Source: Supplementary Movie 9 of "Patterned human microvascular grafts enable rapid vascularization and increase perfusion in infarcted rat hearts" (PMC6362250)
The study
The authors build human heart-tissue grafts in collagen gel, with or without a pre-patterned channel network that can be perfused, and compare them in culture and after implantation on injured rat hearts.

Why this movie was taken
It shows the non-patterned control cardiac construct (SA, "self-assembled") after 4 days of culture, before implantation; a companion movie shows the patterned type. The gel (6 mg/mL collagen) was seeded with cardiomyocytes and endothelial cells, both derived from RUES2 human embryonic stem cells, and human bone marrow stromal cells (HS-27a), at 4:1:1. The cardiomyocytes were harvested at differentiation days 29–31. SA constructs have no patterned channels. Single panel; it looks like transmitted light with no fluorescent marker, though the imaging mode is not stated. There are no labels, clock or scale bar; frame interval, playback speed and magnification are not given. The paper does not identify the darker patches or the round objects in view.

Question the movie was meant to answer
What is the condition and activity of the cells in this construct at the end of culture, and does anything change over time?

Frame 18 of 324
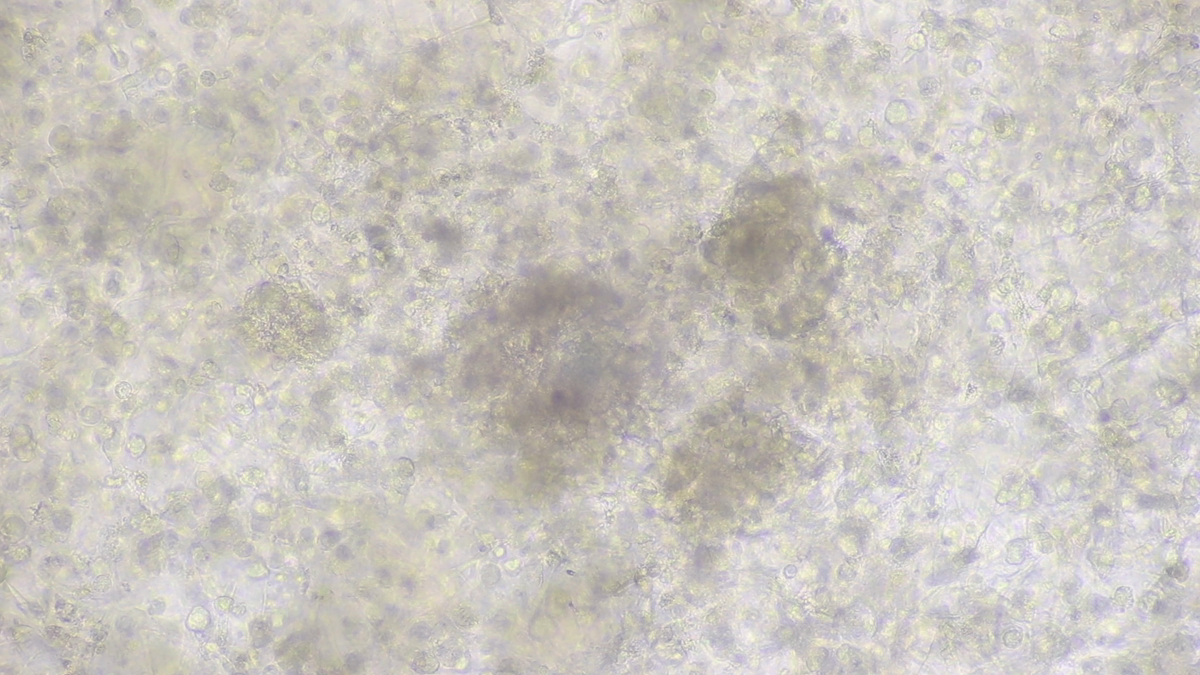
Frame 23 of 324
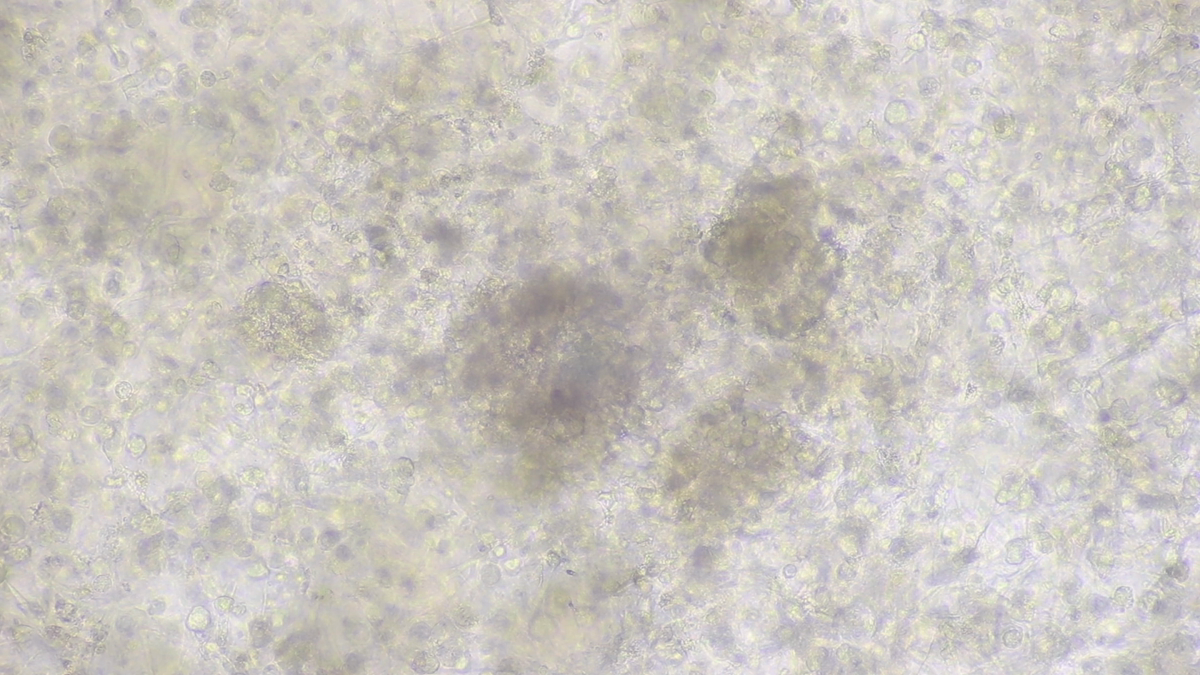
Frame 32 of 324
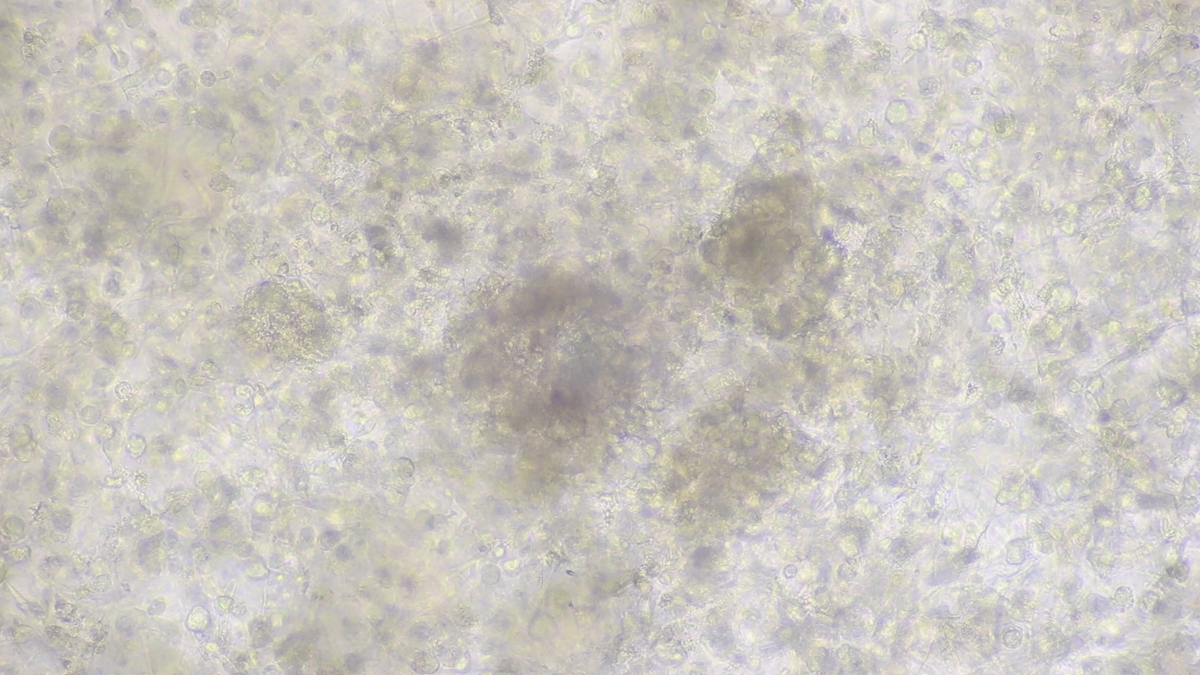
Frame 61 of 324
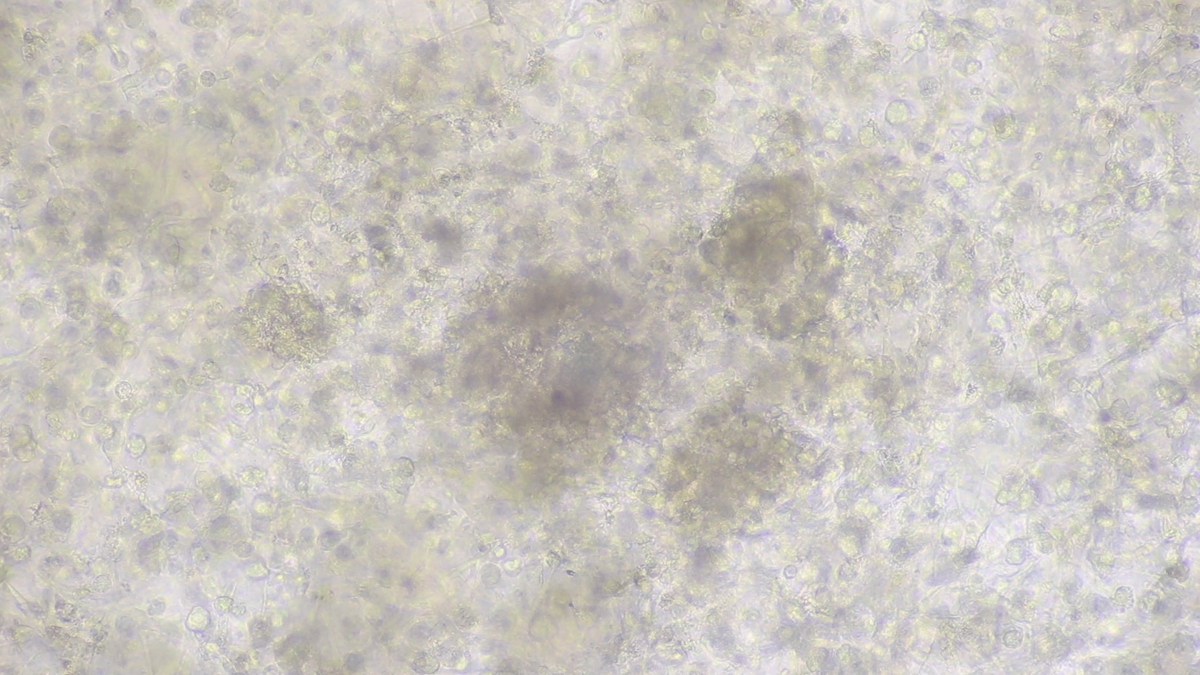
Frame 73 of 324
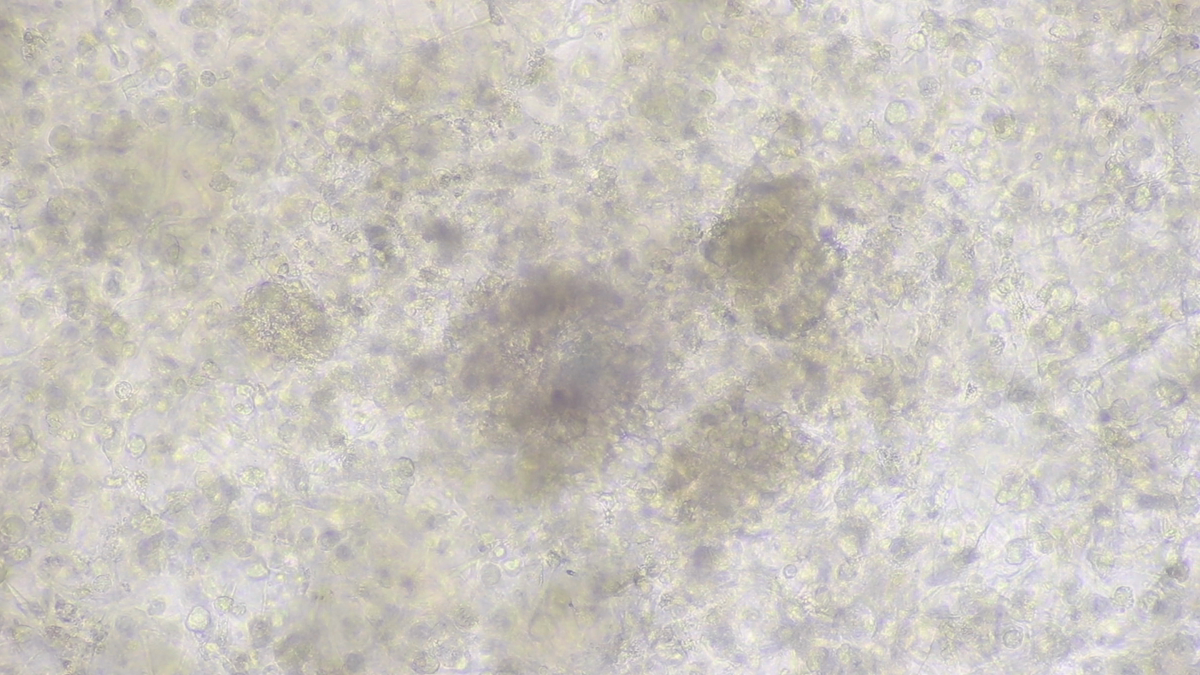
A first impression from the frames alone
The lower cluster's next beat is timed more tightly from the aggregate's last beat than the aggregate is timed from the lower cluster. Seen: onsets in the notes put the aggregate 12, 14, 16, 15, 15 and 21 frames after the lower cluster. The reverse interval, from the aggregate to the next lower-cluster onset, is about 39, 34, 34, 36, 35 and 34 frames, so after the first round it varies by only about two frames. When the aggregate fired late (about 277), the next lower-cluster beat was late by a similar amount (about 311, not 306). The aggregate visibly drags the relaxed lower cluster toward it in each round. Established: an electrotonic or mechanical input can reset a pacemaker's phase. Inference: the apparent follower may reset the leader, so the two would form a reciprocal pair. There are only six rounds and onset error is one to two frames, so a slow change common to both clusters, or chance, remains possible.

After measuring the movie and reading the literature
Beat-timing hint between two heart-cell clusters rests on one beat
Four clumps of lab-grown human heart cells in a gel beat at nearly the same pace, but the sign that the biggest clump resets its neighbour depends on one late beat out of six, in one movie, so it cannot be told from a coincidence or a partly shared slowing.

A reset of one cluster by another needs local pacing or a longer recording; neither is available, so the cause is untested. What can be tested is beat timing, in six rounds of one movie.

The collagen construct holds four clumps of human heart cells that shrink separately: a large central aggregate, a lower cluster, an upper-right cluster and a small left one. Local shrinkage was used because it removes passive dragging. Mean intervals agree closely, 50.7 to 51.8 frames, although the upper-right cluster drops one beat.

The reader's numbers broadly hold. Lower-to-aggregate delays are 10.4, 12.7, 15.1, 14.5, 14.8 and 20.4 frames; aggregate-to-lower intervals are 40.5, 34.8, 34.7, 36.4, 35.3 and 34.8, so five of six are tight. Repeatability is about a tenth of a frame. The aggregate pulls the lower cluster about one pixel in six of six rounds, but the lower cluster is nearly relaxed at the aggregate's onset in only one of six.

The inference is weaker. Over six rounds the spreads, 3.3 and 2.3 frames, do not differ significantly (p=0.38; about 0.08 by resampling). Tightness needs round one left out; leaving out round six reverses it, with slope -0.02. In simulation a full reset every round would be detected 98% of the time, a half-strength one 51%. The observed p of 0.07-0.08 therefore disfavours a full reset and leaves a partial one open. The left cluster's interval tracks the aggregate's phase equally well.

Evidence against my own preferred reading: shared slowing is not established. All four last intervals exceed their earlier means, but only the aggregate's and lower cluster's clearly exceed their earlier ranges, the left cluster's does not, and contraction widths do not lengthen. Simulated drift or slowing shared by just those two reproduces the all-six asymmetry about 30% of the time, but the leave-one-out tightness only 3-6%. Among ordered pairs with six intervals, aggregate-to-lower is the tightest.

Round one, where an early aggregate beat left the lower cluster at an ordinary interval, looks like refutation. However, published human spheroid curves show early inputs having little effect or prolonging the cycle; the aggregate fell at phase 0.20 in round one and 0.37 in round six.

The companion construct beats almost synchronously and offers no test. The source paper's passages report only that beating was detected; Fig. 7, Supplementary Fig. 11 and the movie descriptions show no timing. Mechanically linked spheroids and fibroblast-coupled heart cells already show mutual influence. At most this is a weak new case of a known kind.

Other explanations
(1) C resets LR (reciprocal pair), about 0.27. For: 5 of 6 intervals within 34.7-36.4 frames; late C then late LR in round 6; drag in 6 of 6 rounds; human spheroid phase-response curves show little effect or prolongation from early stimuli, which could allow no shift at C phase 0.20 (round 1) and delay at 0.37 (round 6). Against: slope 0.55, permutation p=0.07-0.08, gone without round 6; in simulation a full reset in every round would be detected 98% of the time with six rounds and a half-strength one 51%, so a full reset every round is disfavoured and a partial one is undecidable; round 1 leaves LR at 50.9 after an early C beat; L's interval follows C phase equally (slope 0.66, r 0.72, p 0.053).
(2) Unconnected pacemakers with similar rates, about 0.1. For: all-six test p about 0.08. Against: near-equal mean rates; leave-one-out tightness occurs in 0.3-0.9% of independent simulations, though no correction was made for looking at several pairs.
(3) LR drives C through a recovery-dependent delay; included within the best explanation as one-way coupling. For: delays lengthen; LR-to-UR delay is shortest after UR's dropped beat (6.1 vs 9.1-9.6). Against: alone it does not explain why LR itself was late.
(4) Codec or onset artefact, about 0.03: repeatability 0.12 frame or better.

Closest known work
Nearest: PMC12900431 (passages opened): optogenetic phase-response curves of human iPSC-cardiomyocyte spheroids; early stimuli have negligible effect or prolong the cycle, late ones shorten it; discontinuity at phase 0.38-0.71; used to model parasystole. Same: an input shifts a human cardiac cluster's next beat. Differs: controlled stimulus, coupled spheroid pair, one-way. Left as new: only the unproved suggestion that non-touching clusters in unpatterned collagen reset each other.
PMC8313529 (passages opened): two separate human cardiac spheroids beat synchronously when linked only mechanically by a plate, with irregular spells and arrests. Same: mechanical mutual influence without contact. Differs: plate compression, not collagen.
PMC3123623 (passages opened): cardiomyocytes coupled through fibroblasts synchronise with longer delay and sometimes larger interval fluctuation. Differs: single cells, millisecond delays.
PMC5797104 (abstract in search only): theory of mechanical entrainment by a probe. PMC13134431 (abstract in search only): review of mutually entrained pacemakers.

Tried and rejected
Compression artefact: 30-frame spikes do not set beat timing. Passive drag mistaken for beats: removed by using local strain. UR as driver of LR: UR skipped round 3 with LR's interval ordinary; slope 0.04. L as driver of LR: slope -0.01. Network-wide slowing as a full account: L stays in range and half-widths do not lengthen. Adding L's interval as a covariate leaves a C-delay coefficient of 0.54, but six rounds make this weak. Drag size: 0.95-1.11 px, no evident relation to next interval. Other dark patches show no clear contraction. Real time and velocity not computed: frame interval unknown.

